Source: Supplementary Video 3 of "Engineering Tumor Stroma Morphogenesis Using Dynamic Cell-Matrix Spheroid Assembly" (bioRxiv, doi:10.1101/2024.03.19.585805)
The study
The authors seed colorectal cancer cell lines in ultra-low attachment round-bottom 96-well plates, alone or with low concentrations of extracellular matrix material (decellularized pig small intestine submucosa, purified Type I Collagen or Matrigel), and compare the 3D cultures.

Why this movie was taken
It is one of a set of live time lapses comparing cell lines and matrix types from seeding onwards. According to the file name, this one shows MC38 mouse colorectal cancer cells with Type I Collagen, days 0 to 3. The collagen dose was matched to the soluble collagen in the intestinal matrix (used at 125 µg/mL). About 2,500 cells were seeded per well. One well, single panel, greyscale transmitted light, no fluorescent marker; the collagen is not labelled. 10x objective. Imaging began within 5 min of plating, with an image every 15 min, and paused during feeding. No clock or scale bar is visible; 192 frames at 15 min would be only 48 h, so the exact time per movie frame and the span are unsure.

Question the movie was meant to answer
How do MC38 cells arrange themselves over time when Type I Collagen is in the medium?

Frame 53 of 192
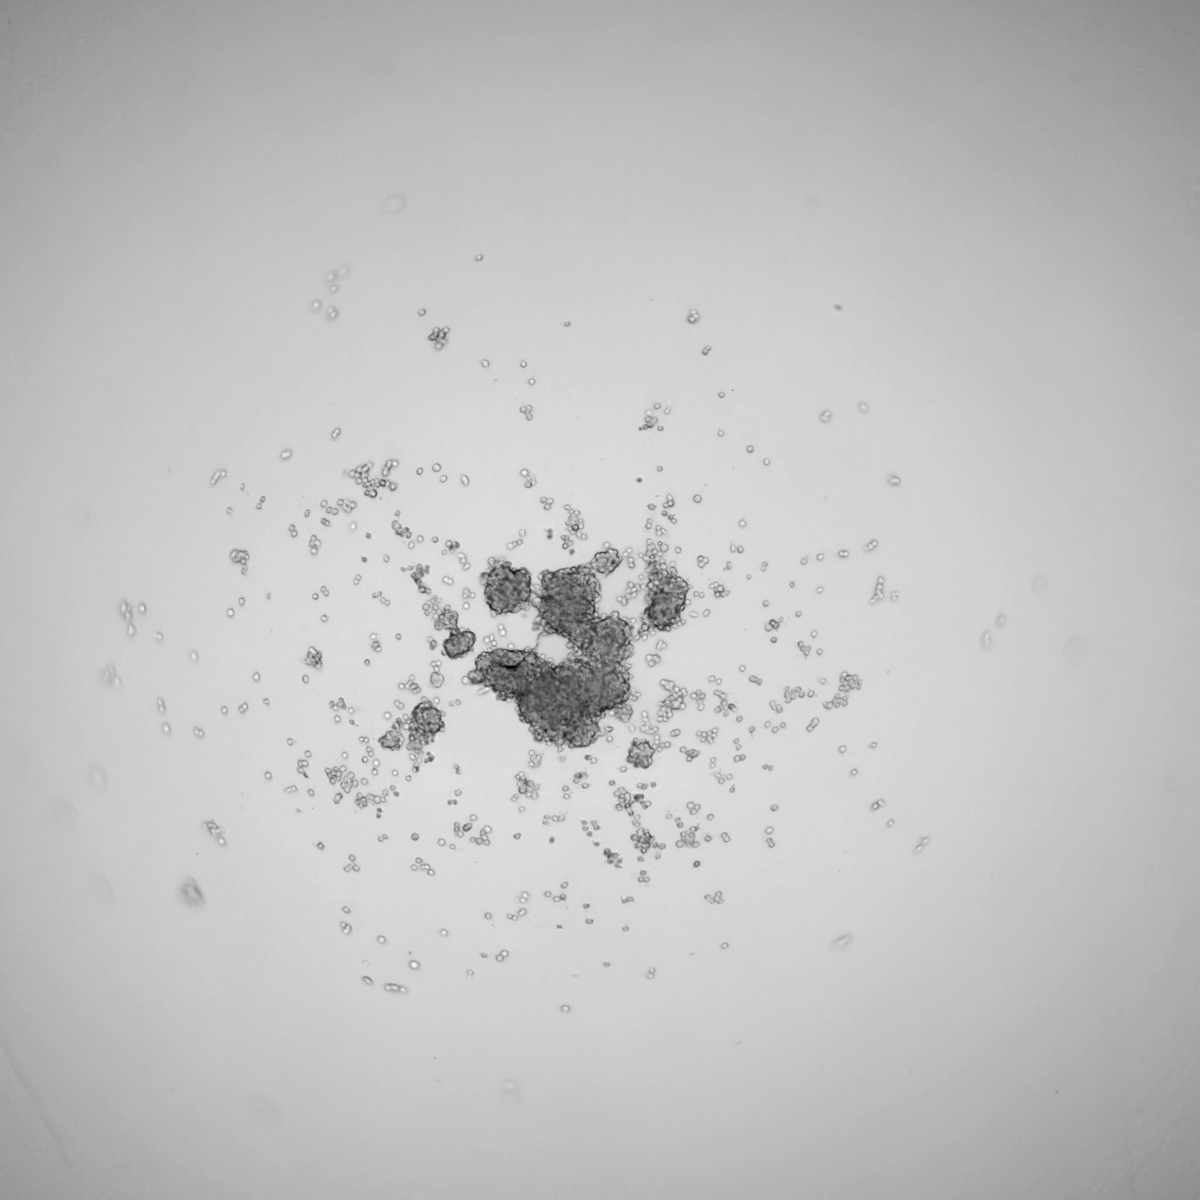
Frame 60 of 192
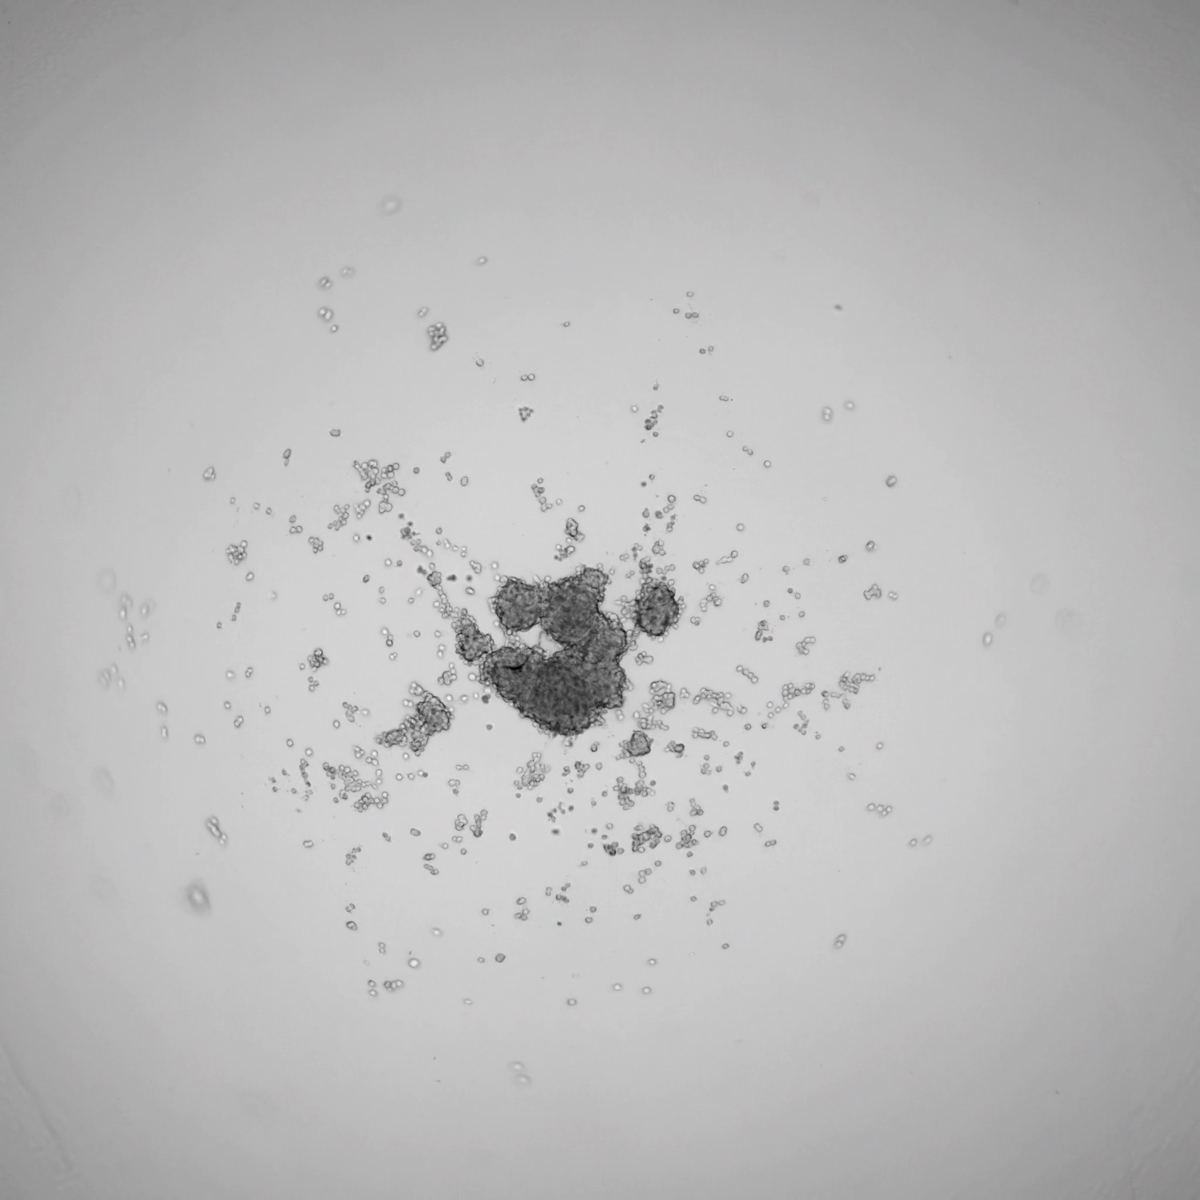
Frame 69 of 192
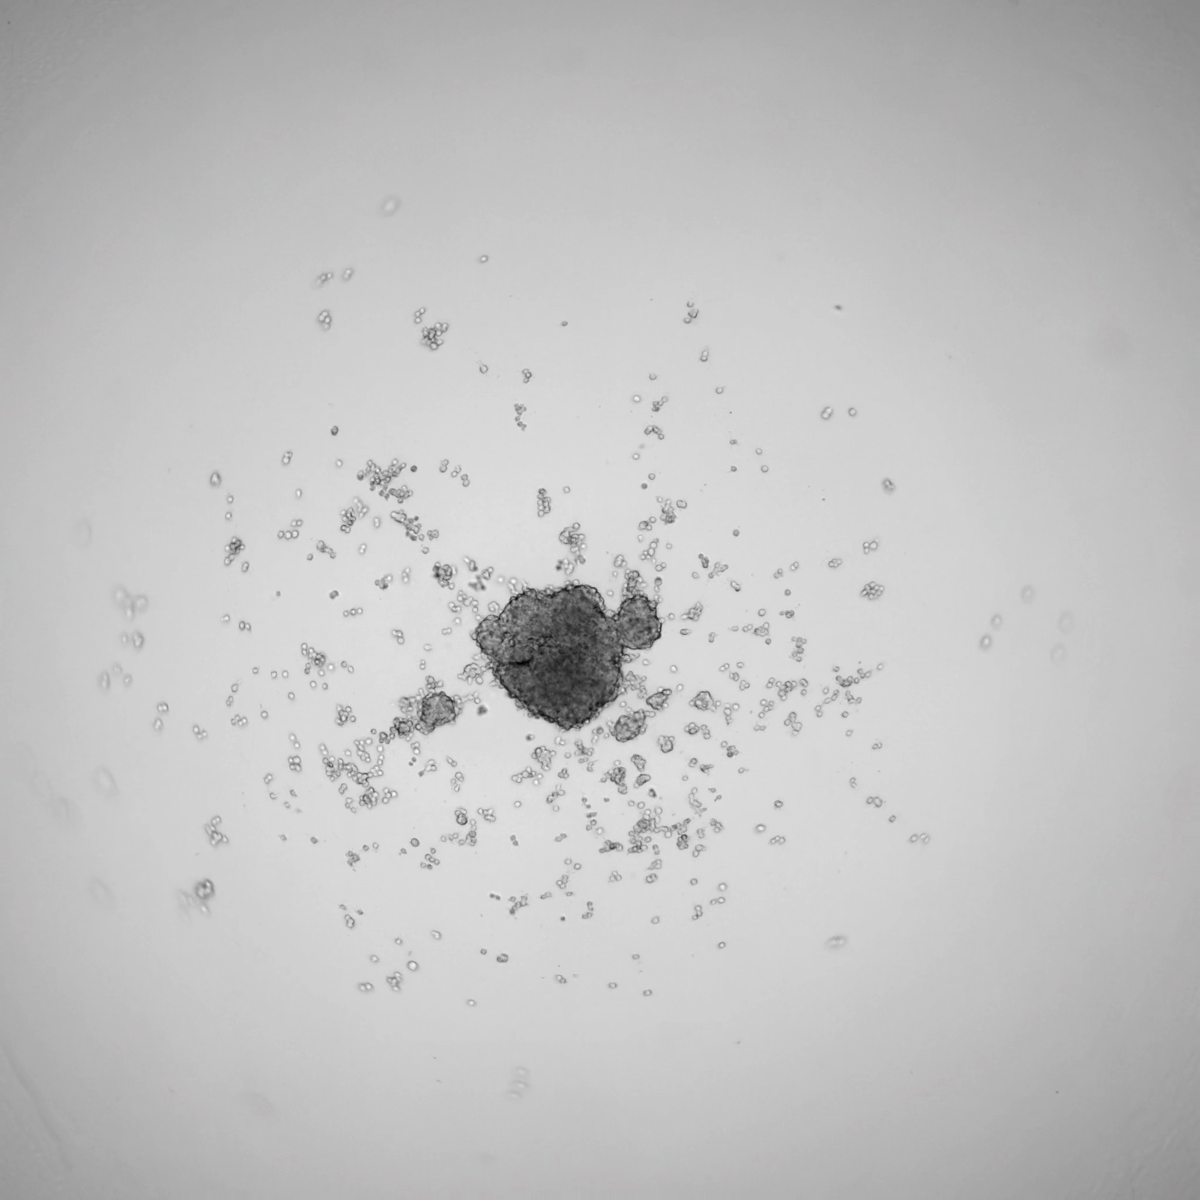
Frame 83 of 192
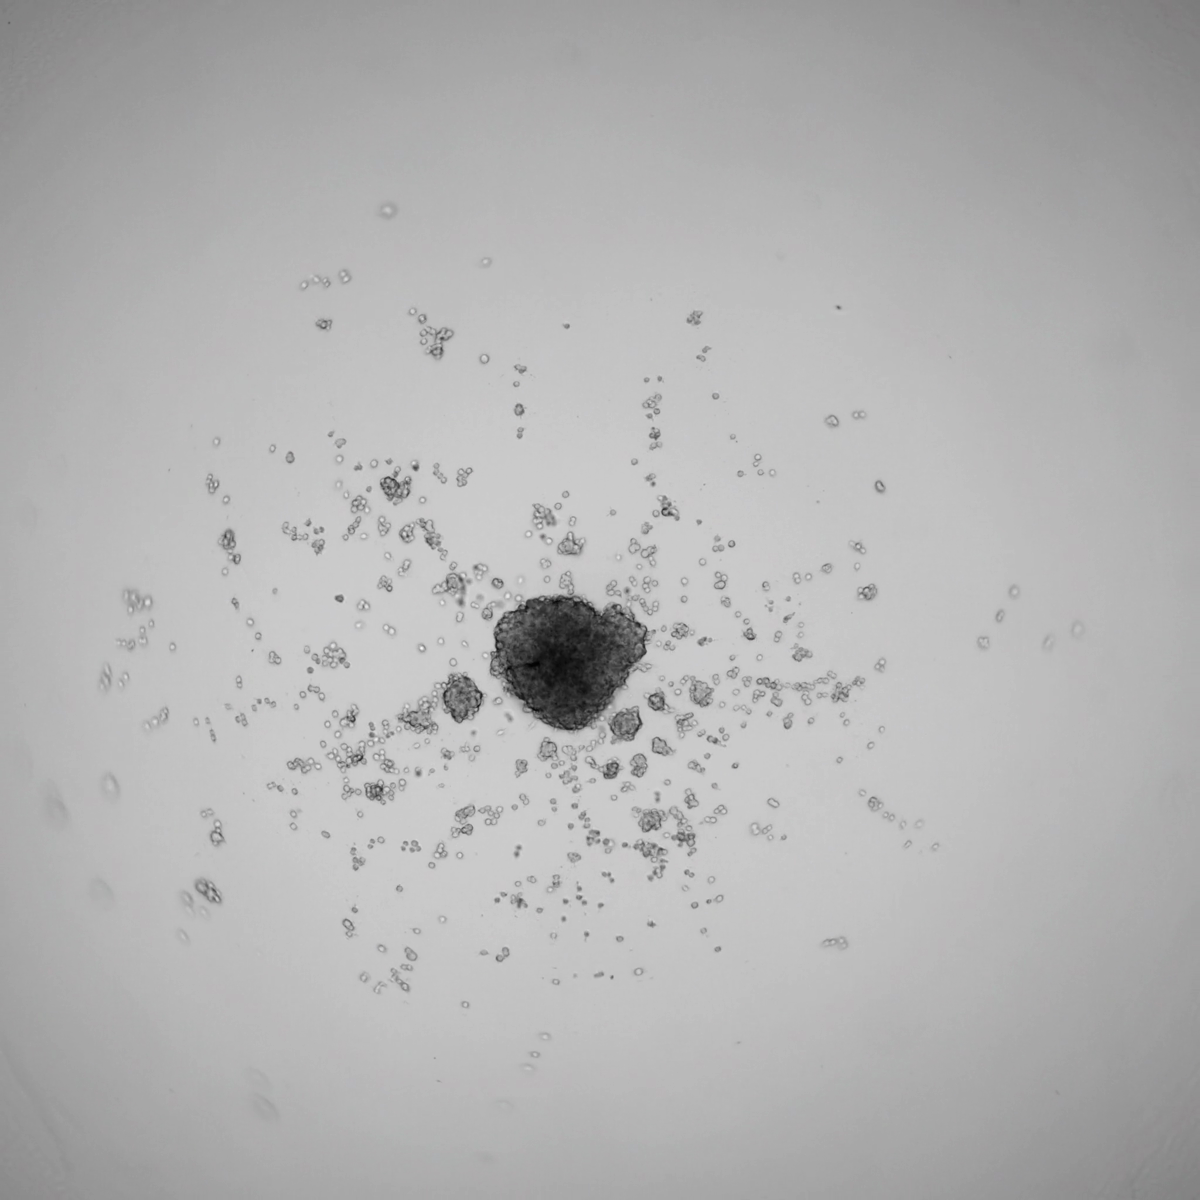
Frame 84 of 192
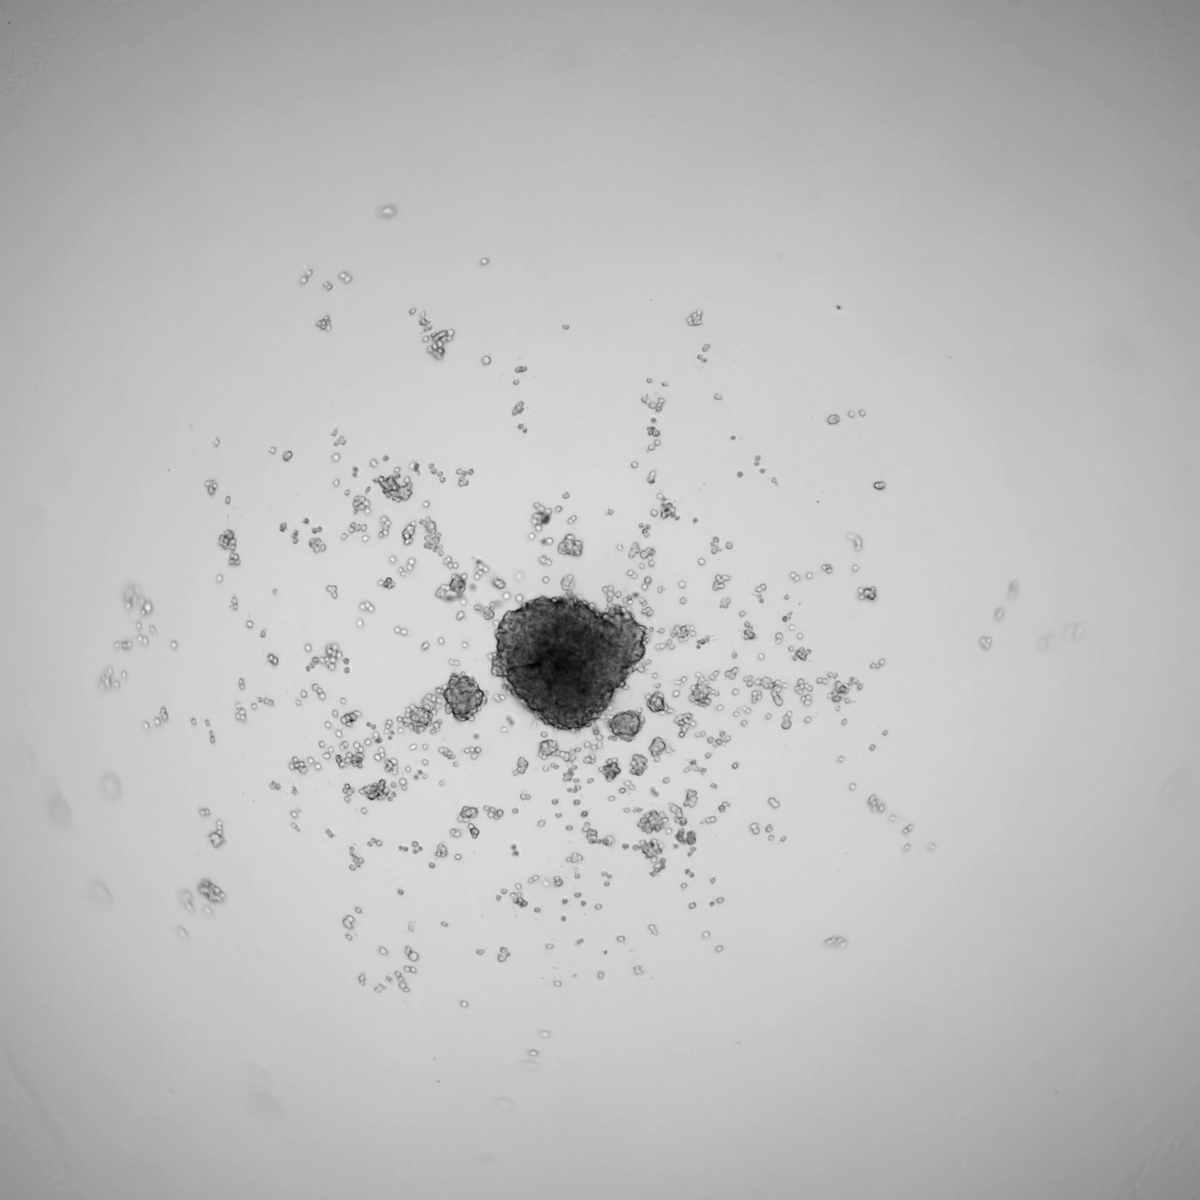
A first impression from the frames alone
Uncollected cells multiply as a separate population while the central spheroid shrinks or holds its size. The frames show the fringe covering progressively more area, about 2.6 times more at the end than at frame 53 by the summary's measure, although neighbours are lost to the spheroid. Single cells become pairs that later part, and small discs appear across the fringe. Meanwhile the spheroid's outline shrinks to about frame 124 and then stays nearly constant apart from fusions. It is known that carcinoma cells can divide without floor anchorage and that crowding can restrain division in compact spheroids. I infer that, with collagen, much of the net growth may occur outside the dominant spheroid, so a spheroid-diameter readout would miss it. Spheroid thickening could hide growth in projection, and cell spreading or refocusing could inflate fringe area.

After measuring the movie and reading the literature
Loose cells multiply beside a stalled spheroid outline
In one filmed well with dissolved collagen, mouse colon cancer cells left outside the main spheroid kept dividing while the spheroid's outline stopped enlarging, although one well each of the same cells without collagen and with Matrigel did enlarge.

What could not be tested comes first: there is one well, one projection and no nuclear label, so division and death rates in the spheroid and in the loose cells cannot be compared. The idea that most growth lies outside the spheroid stays unproven.

What is seen is clear. In MC38 with dissolved collagen many cells never joined the main body. In a sparse patch watched frame by frame, at least 6 of 8 cells became doublets between frames 127 and 145, mostly before any new cell entered. In a random draw of 14 isolated objects only 3 cells could be followed, and 2 of these divided. Fringe area rose 2.7-2.8-fold from frame 53 to 192 at three thresholds, with no large refocus step. Peak proxies rose 2.5-3.3-fold but often mark halos. Cells also slide into focus from the wall and the fringe spreads outward, so the fold change is not a pure division rate.

The spheroid's body area went from 16,135 px (frame 75) to 12,226 (120) and 12,944 (192), despite fusions. In the single MC38-alone and MC38 + Matrigel wells it grew 33% and 51% over frames 75-192. Clipped absorbance was flat after frame 100 in the collagen spheroid but not in cells alone. Hidden thickening remains possible in so dark a body.

Other movies split the two halves. A growing fringe was seen in 2 of 2 collagen wells (MC38, CT26) and was nearly absent in 2 of 2 cells-alone wells; MC38 + SIS consolidated. The stall was seen in 1 of 2 collagen wells: the CT26 body enlarged by fusion.

The paper describes coalescence, then growth, takes the largest object as the spheroid, and marks day-3 collagen diameters 'nf'. Two of its results go against a lasting arrest: MC38 diameters match cells alone at days 5 and 7, and %Ki67 is similar in all MC38 conditions. Lower day-7 cell number, luminescence and viability would fit death balancing division, and show that the fringe does not mean more total growth.

The nearest opened papers are the preprint itself and a study of solid stress in confining gels. Left as new are the counted divisions beside a stalled outline, and a caution that an early diameter readout omits these cells. Labelled nuclei in 3D, with fringe-removed wells, would decide. Frame times are uncertain; spheroid size at frame 192 of MC38 alone fits the paper's day 3, suggesting about 22 min per frame on average.

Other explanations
(1) Spheroid thickens or keeps compacting, hiding growth. For: darkens to frame 100, blurs later. Against: clipped absorbance is then flat while the control rises, though the signal is near black. 0.35. (2) Fringe gain is mainly cells sliding into focus or spreading out. For: wall inflow, outer ring rises far more than inner. Against: counted divisions; middle ring also rises 163 to 611. Contributory; 0.08 as main cause. (3) Spheroid sheds cells. For: blurred material beside it. Against: divisions far from it. 0.07 as main cause. (4) Refocus or threshold artefact. Against: small jumps, three thresholds. 0.03. (5) Division continues in the spheroid but is balanced by death. For: similar Ki67, lower day-7 viability in MC38 + collagen. Compatible with a net stall; it would refute reduced division as the cause. 0.4 as the reason for a stall. (6) Well-to-well difference. 0.15 for the fringe, 0.4 for the stall.

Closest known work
Nearest: PMC11188064, the source preprint (found; text opened by DOI): same movies, delayed coalescence then growth; does not measure dividing loose cells. New here: the count of dividing fringe cells and the same-well contrast with the outline. PMC2645686 (passages opened): solid stress in agarose suppresses proliferation and induces death in tumour spheroids; similar theme of restrained compact growth, but a confining gel and no such stress is shown here. PMC5707024 (passages opened): Geltrex gave single compact spheroids of breast lines; different matrix, opposite outcome. PMC7359337 (abstract only): carcinoma cells proliferate in ultra-low attachment culture, so anchorage-free division is known. PMC3598098 (abstract only): spheroid growth models with quiescent regions. None found in these searches compares loose-cell and spheroid growth in one well with dissolved collagen.

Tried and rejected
First segmentation merged spheroid and fringe. The -0.2 contour leaks late (frame 192), so an opened body measure was used. The middle overlay panel in a check rendered wrongly and was not used. Sphere-volume sums for irregular clumps not used. Peaks not used as cell counts. CT26 + collagen frames 70 and 100 failed segmentation and were dropped. Automatic nearest-neighbour tracking failed for 10 of 14 random objects, so no division rate is given. Outer-ring doubling (40 frames) not read as division, because cells also enter it.

